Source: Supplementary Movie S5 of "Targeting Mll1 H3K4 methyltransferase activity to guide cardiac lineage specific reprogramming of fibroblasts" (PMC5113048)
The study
The authors force fibroblasts to make three heart transcription factors (Mef2c, Gata4 and Tbx5, together MGT) from a retrovirus, aiming to turn them directly into cardiomyocyte-like cells. They test how epigenetic regulators, including the H3K4 methyltransferase Mll1, affect this conversion.

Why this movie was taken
Most of the work uses mouse embryonic fibroblasts; this movie belongs to a test with neonatal cardiac fibroblasts instead. The cells received MGT and were treated with MM408, a small molecule that blocks the interaction of Mll1 with WDR5; they were filmed at 4 weeks. A companion movie shows cells without MM408. This is a single transmitted-light view of a living culture; no fluorescent marker is evident, and the orange-brown tint is not described as a stain. No clock or scale bar is printed; frame interval, magnification and scale are not stated. The movie was identified from its caption and file order.

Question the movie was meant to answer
Do any cells in this culture move or contract on their own, and if so, where and how regularly?

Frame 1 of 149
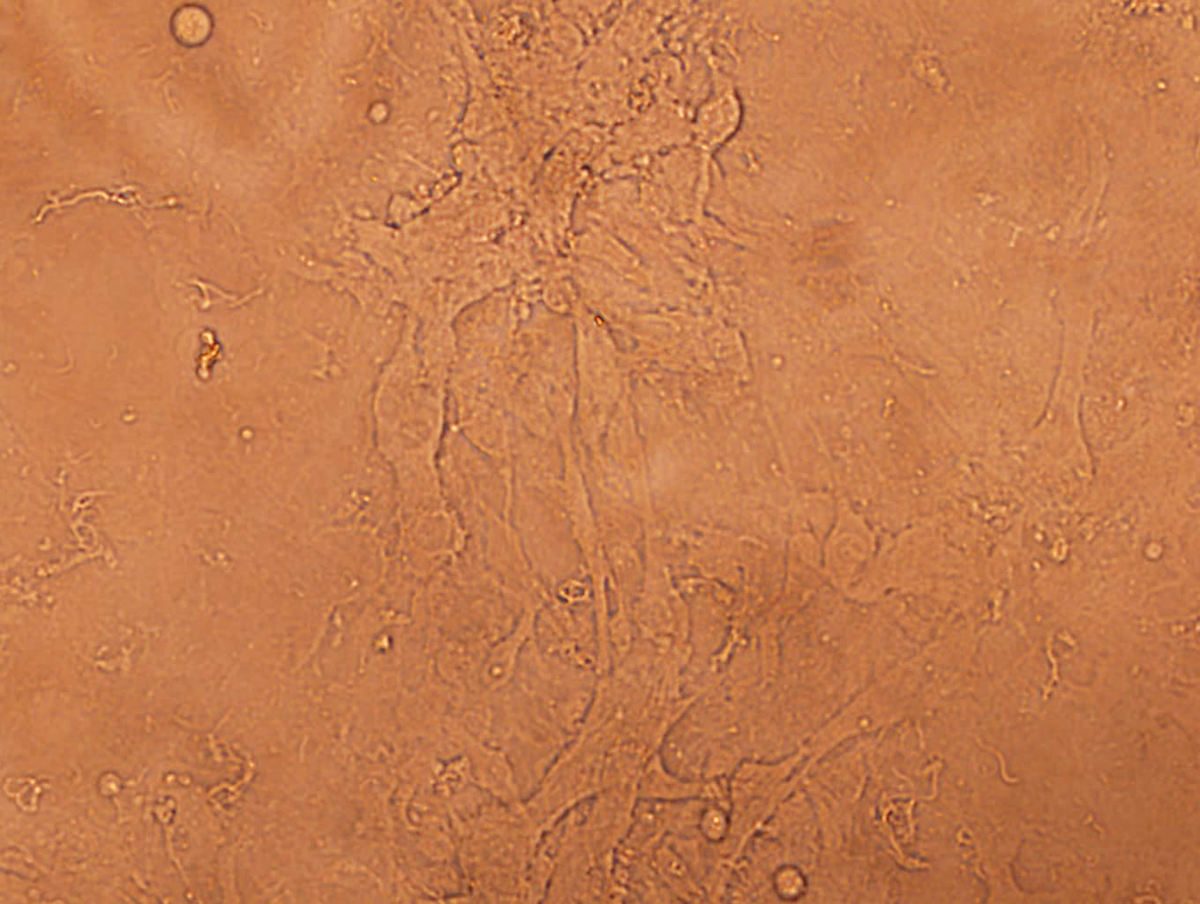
Neonatal cardiac fibroblasts, four weeks after receiving Mef2c, Gata4 and Tbx5, are being pushed from a matrix-secreting identity toward a contractile one. The three factors co-operate at cardiac enhancers to switch on genes for sarcomeres, ion channels and calcium handling. Mll1 needs WDR5 for full H3K4 methylation, a mark of active genes, so MM408 probably weakens programmes that compete with the cardiac one. A fully converted cell would depolarise spontaneously, release calcium from its sarcoplasmic reticulum and shorten its sarcomeres, and gap junctions could pass the beat to its neighbours. Fibroblasts can pull on their surroundings too, but slowly and without rhythm, so repeated quick shortening is the functional test here.

At this moment the culture is uneven. A crowded, granular cluster, probably several cells deep, gives way to long, spindle-shaped and branching cells that run in a strand toward a second junction of cells. Around them the cells are so thin that their borders barely show, and the crooked threads and refractile clumps there are probably cell remnants or debris. Elongation fits either fibroblasts or partly converted cells, and no striations are resolved. One frame cannot show beating; the cluster and its connected strand are plausible places to look for it.

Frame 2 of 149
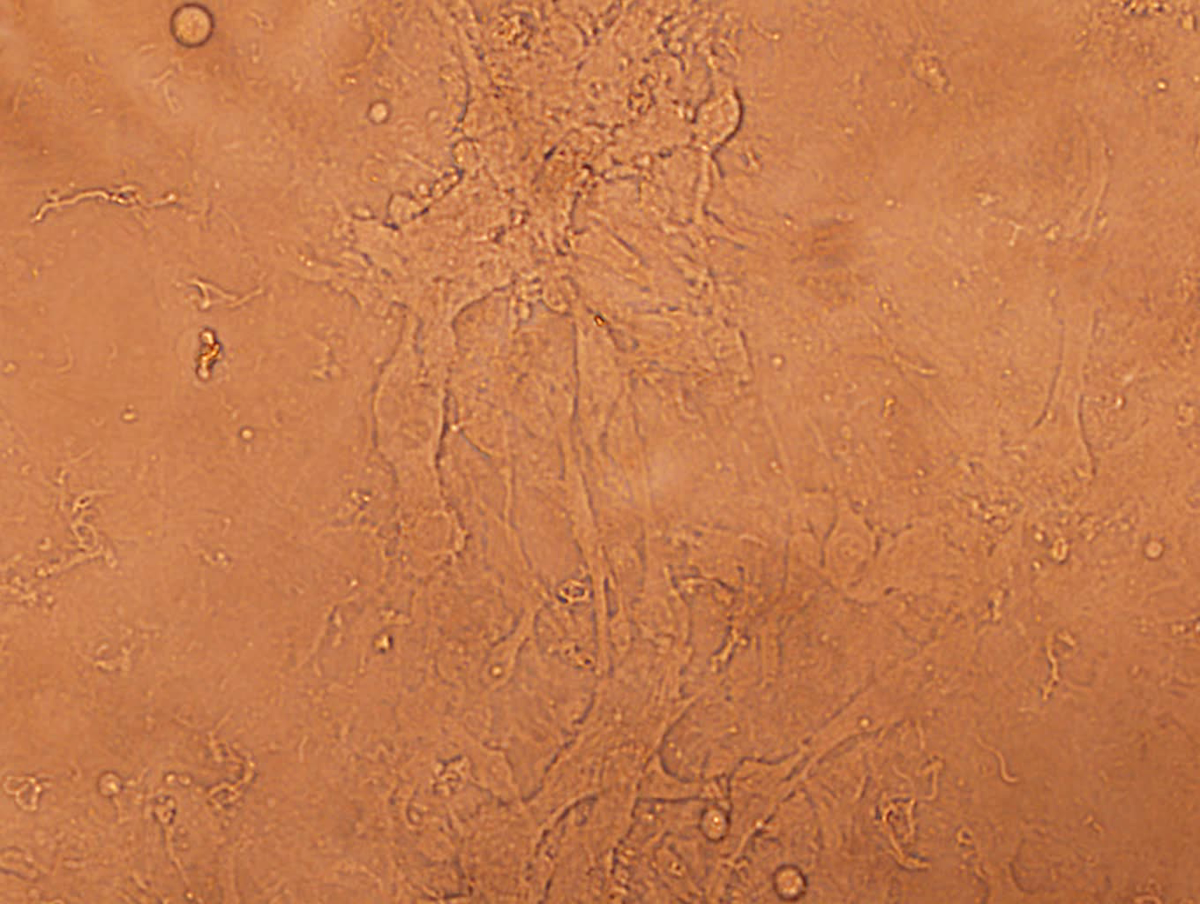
Parts of the culture are already changing shape across this single step. Points in the middle of the cluster and in the second junction at the far end of the strand shift by about a fiftieth of a nucleus's width, while the refractile clump on the bare side stays fixed. Drift of the whole field would have carried the clump along, so the movement belongs to these cells. The spindle's upper end and the cell beside it at the cluster's base do not move.

Two frames cannot show a full cycle, so this could be part of a twitch or part of a relaxation. Its being confined to the cluster and the junction is still informative. If these cells are converting, calcium rising and falling in some of them while others rest would give this patchy picture, whereas slow fibroblast traction should not differ so sharply from place to place in one step. Whether the shift reverses will decide between them.

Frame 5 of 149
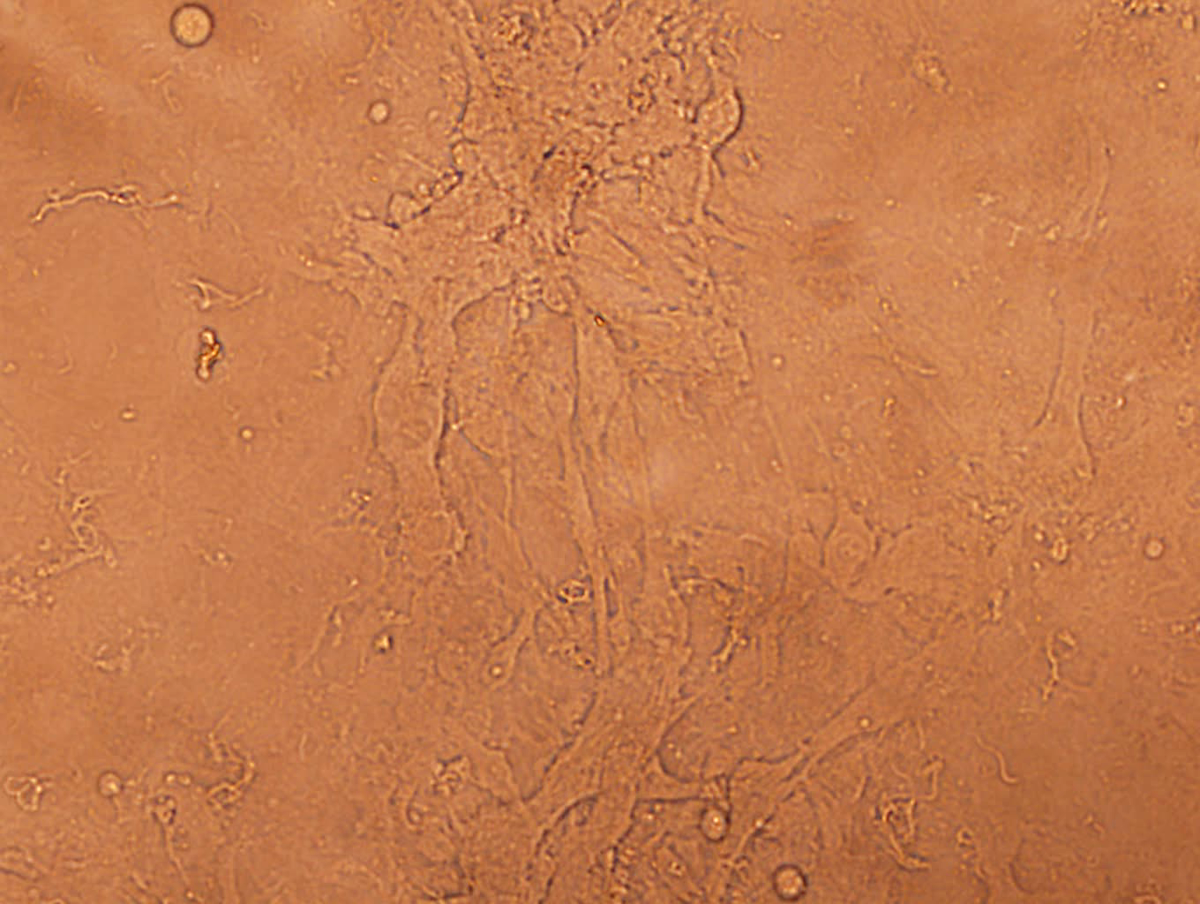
A cell at the base of the cluster, next to the root of the central spindle, twitches: it shortens at frame 3 and is back at its resting shape by frame 4. Its two sides move towards each other by a small amount, less than a tenth of a nucleus's width, and the spindle's upper end is tugged sideways with it. Shortening and full relaxation within about two frames is what a cardiomyocyte-like cell does when calcium is released onto its sarcomeres and quickly pumped away; fibroblast traction would not let go so fast.

The second junction also jerks at frame 3 and returns at frame 4, and points inside the cluster shift back and forth on their own timing. The refractile clump on the bare side does not move, so this is not a shake of the field. The broad change in brightness over that bare side is an out-of-focus shadow moving off and has nothing to do with the twitches.

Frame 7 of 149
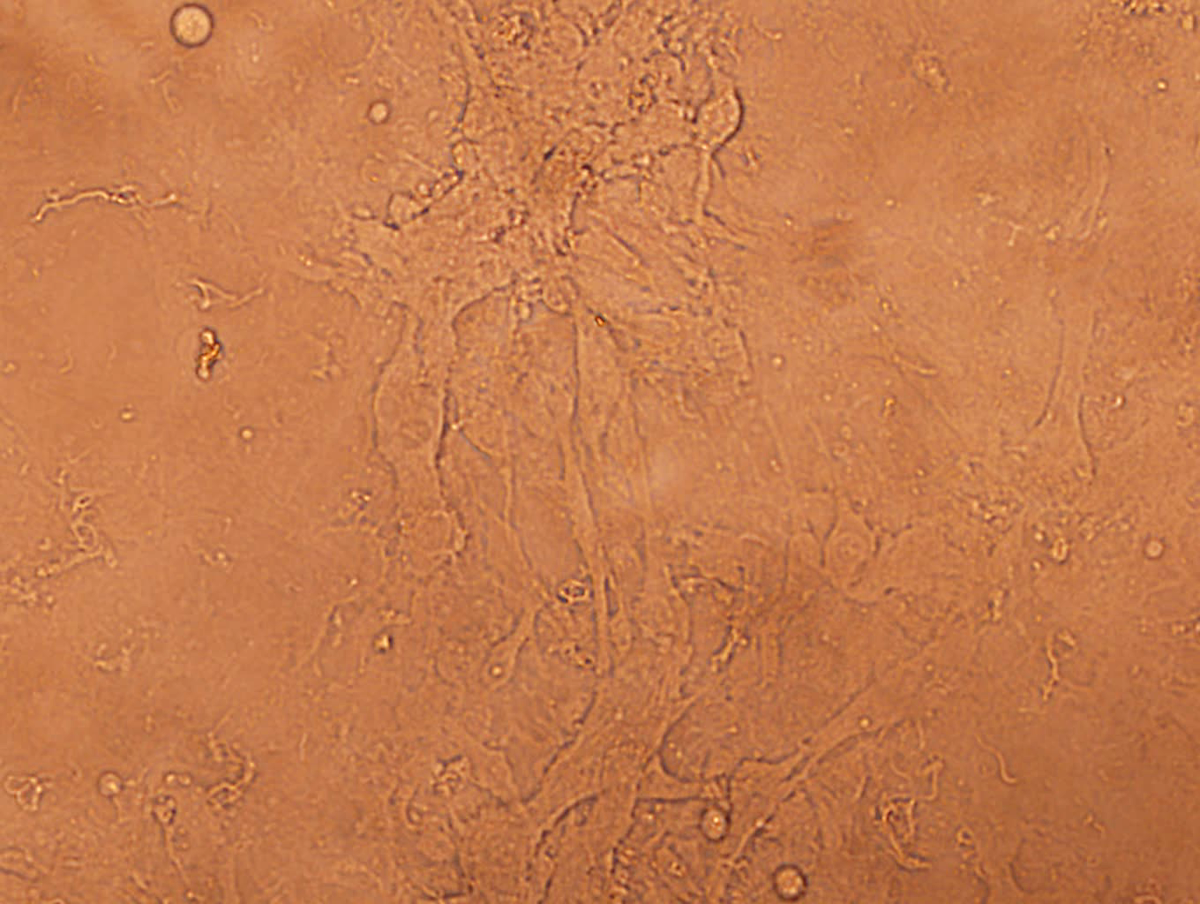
The cluster contracts while the cell at its base rests. Around frame 6 cells in the cluster pull together and by frame 7 they have let go, whereas the base cell stays relaxed through frames 5 and 6 and only begins to move again at frame 7. In the previous frames the order was the reverse, so these two places, although they touch, are not following one signal.

Gap junctions normally make neighbouring cardiomyocytes beat together, each action potential passing on within a fraction of a beat. Separate timing so close together suggests that coupling across this border is weak or missing, or that unconverted fibroblasts lie between the two. Other reprogramming work finds that many cells make cardiac proteins without assembling contractile structures (PMC6800441). That would leave contracting cells scattered among silent ones, but this view cannot show which cells express what.

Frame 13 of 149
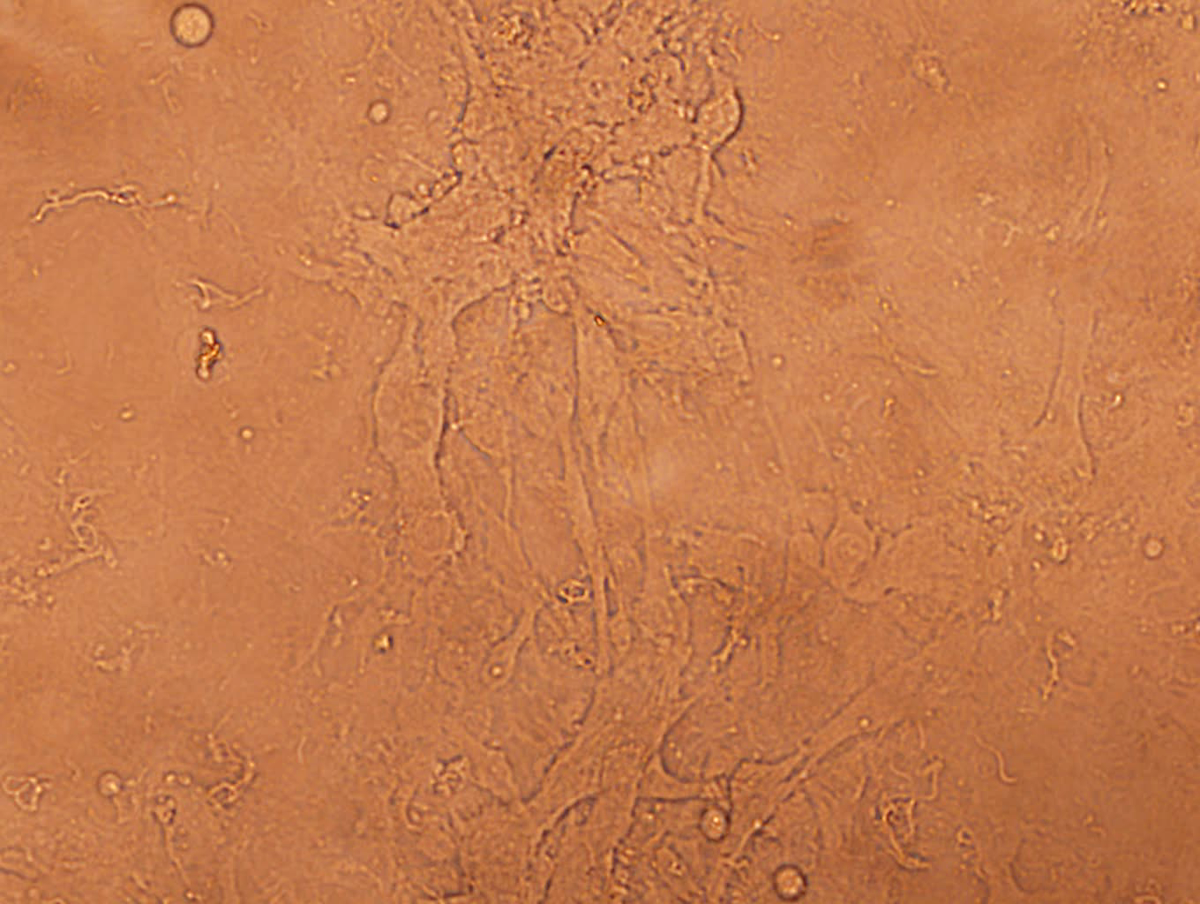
Twitches now repeat at the same places. The base cell shortens at about frames 8 and 11, each time returning to the same resting shape, as it did at frame 3. Near frame 12 the cluster pulls together again, and the second junction tightens over frames 11 to 12. A small area flanking that junction, on its bare-side edge, also twitches near frame 11. Each twitch lasts one or two frames.

Returning to one resting shape after every shortening shows that these cells cycle between contraction and relaxation and do not creep. With nothing in the movie pacing them, each site probably has its own pacemaker activity: membrane current, or calcium leaking from the sarcoplasmic reticulum, brings the cell back to threshold. The thin cell whose border looks sharper beside the spindle is the base cell, and its border is moving because it contracts.

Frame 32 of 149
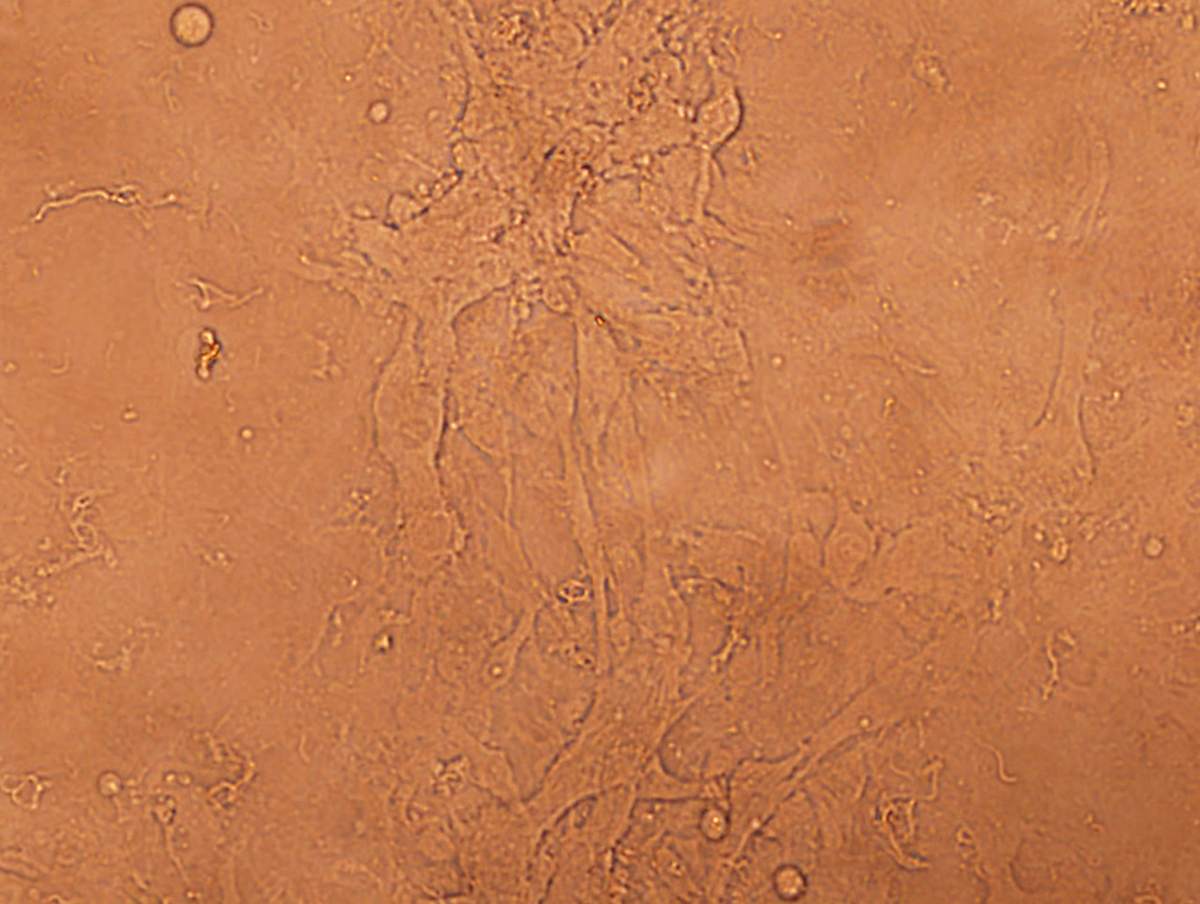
The cells keep beating throughout this stretch. The base cell shortens about five times between frames 13 and 32, and the cluster and the second junction about as often. Each site's beats are roughly three to six frames apart. Base cell and cluster peak together near frames 15, 18, 20 and 24, whereas earlier they alternated, so they may sometimes share a signal or may have fallen into step by chance.

The junction carries a second, slower movement. The long cell running on beyond it makes broader shifts, near frames 20 to 24 and again near 33, that take several frames to develop and fade. Two tempos in one place suggest two cells, one of which is slow to relax or rarely fires. No cell edge advances or retracts, so the recording probably spans only seconds to a minute or so. In other work, isolated mouse cardiomyocytes had mean intervals between beats from about 0.1 to 5 seconds (PMC8178324), and a few frames per beat could lie in that range.

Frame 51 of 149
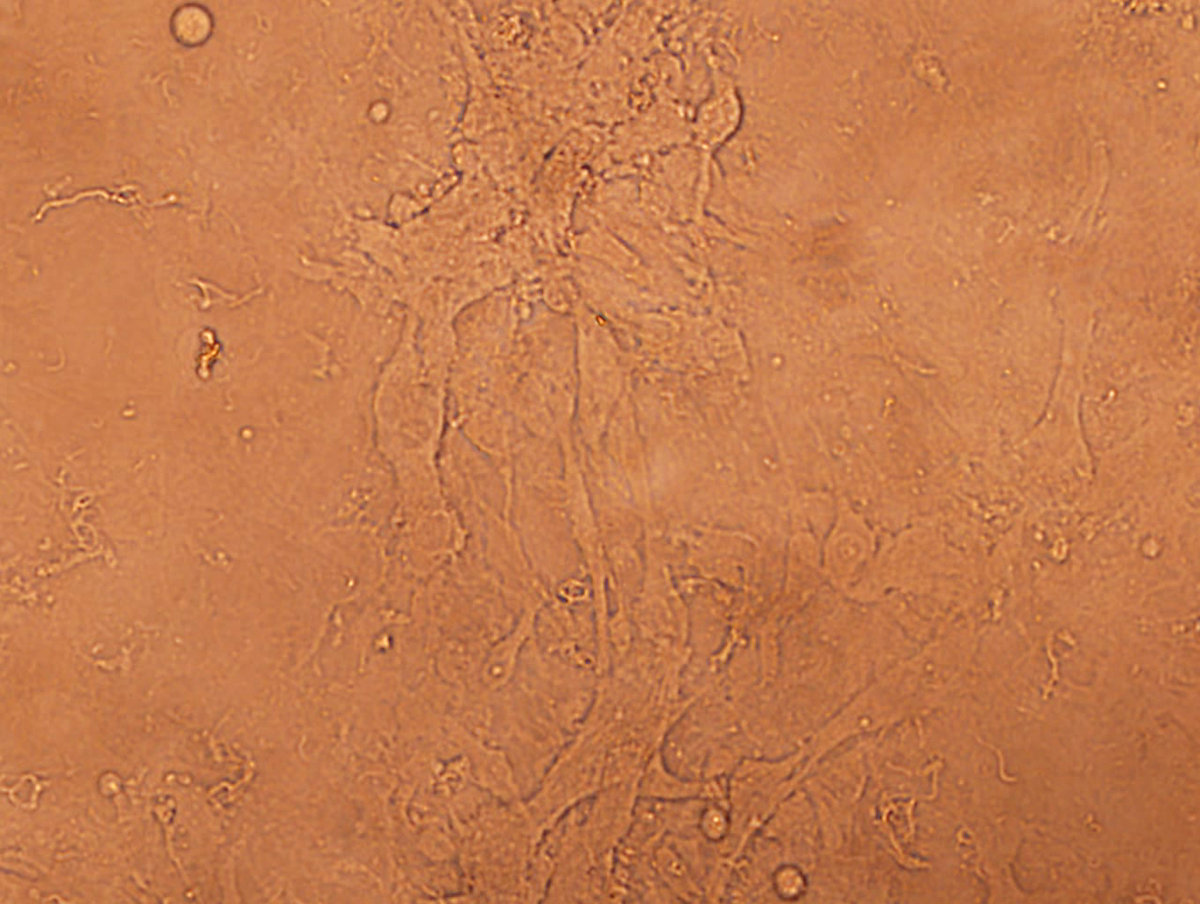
The separate rhythms persist. From frame 32 to 51 the base cell shortens about seven times, two to five frames apart, the cluster about six times and the second junction about five times. They now coincide only occasionally, near frames 39 and 42, so the agreement seen earlier was not lasting entrainment. The small rounded cells where the cluster meets the strand are jogged mainly when the base cell contracts, as cargo would be, and then return.

The long cell beyond the junction shifts slowly again near frames 33 and 44, about ten frames after its previous movement. A slower cell in the same tissue could have less pacemaker current, a more stable resting membrane or a longer calcium reload.

Stable tempo at each place, with different tempo and timing between places, is what electrically separate beating cells would show. One mechanically or electrically joined sheet would move in the same frames.

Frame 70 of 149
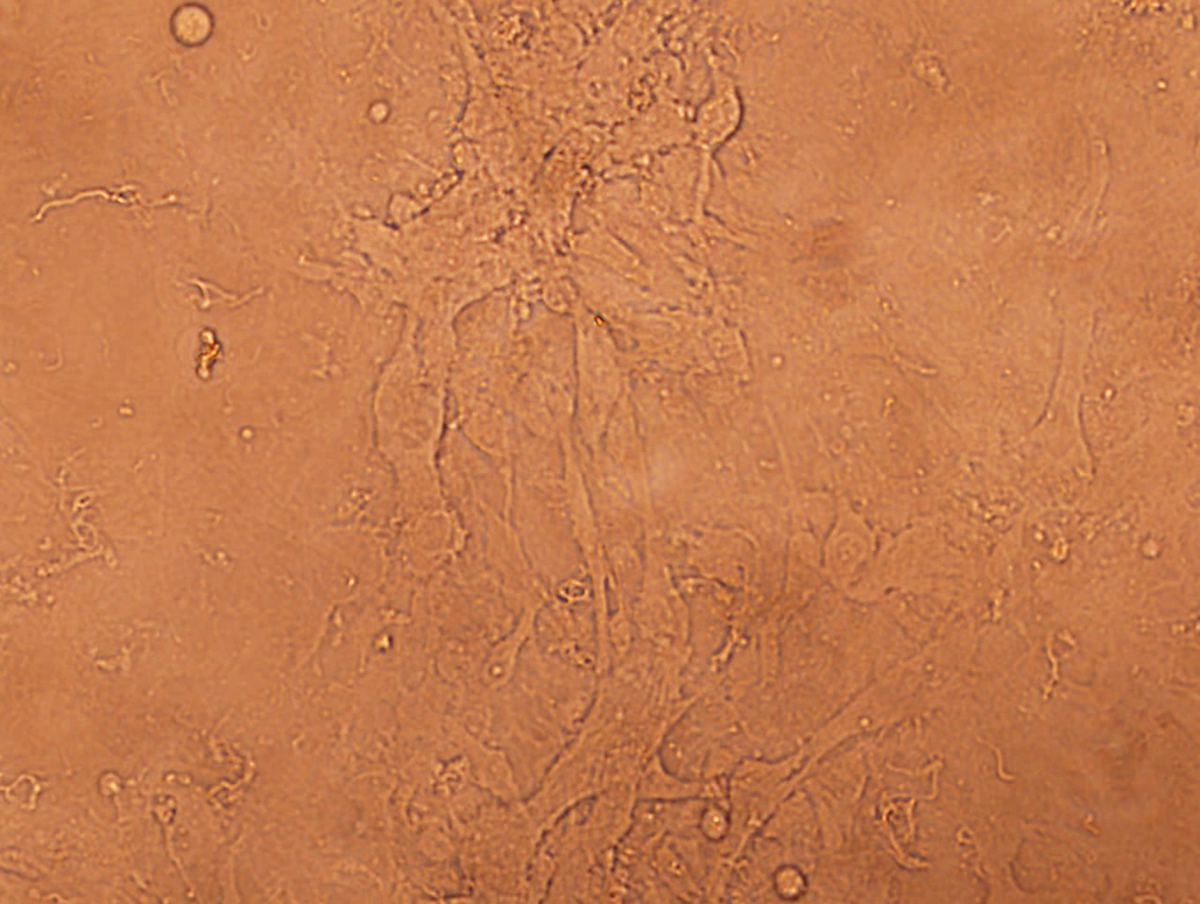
Beating goes on at all the active sites. From frame 51 to 70 the base cell shortens about five times, the cluster six and the second junction about seven, and the small area flanking the junction twitches about as often as the junction does. The slow movement beyond the junction returns near frames 60 and 69.

The flat cell to the side of the strand is a useful contrast. Its round nucleus, with what is probably a nucleolus inside, keeps its place and shape, and the long oblique process below it shows no beat, while cells a short distance away contract. It could be an unconverted fibroblast or a cell that made cardiac proteins without working sarcomeres. Either would fit the incomplete conversion found in other reprogramming cultures.

From about frame 60 an out-of-focus body enters over the sparse area beyond the process. It does not shift the cells beneath it, so it is probably floating in the medium and is not a contraction.

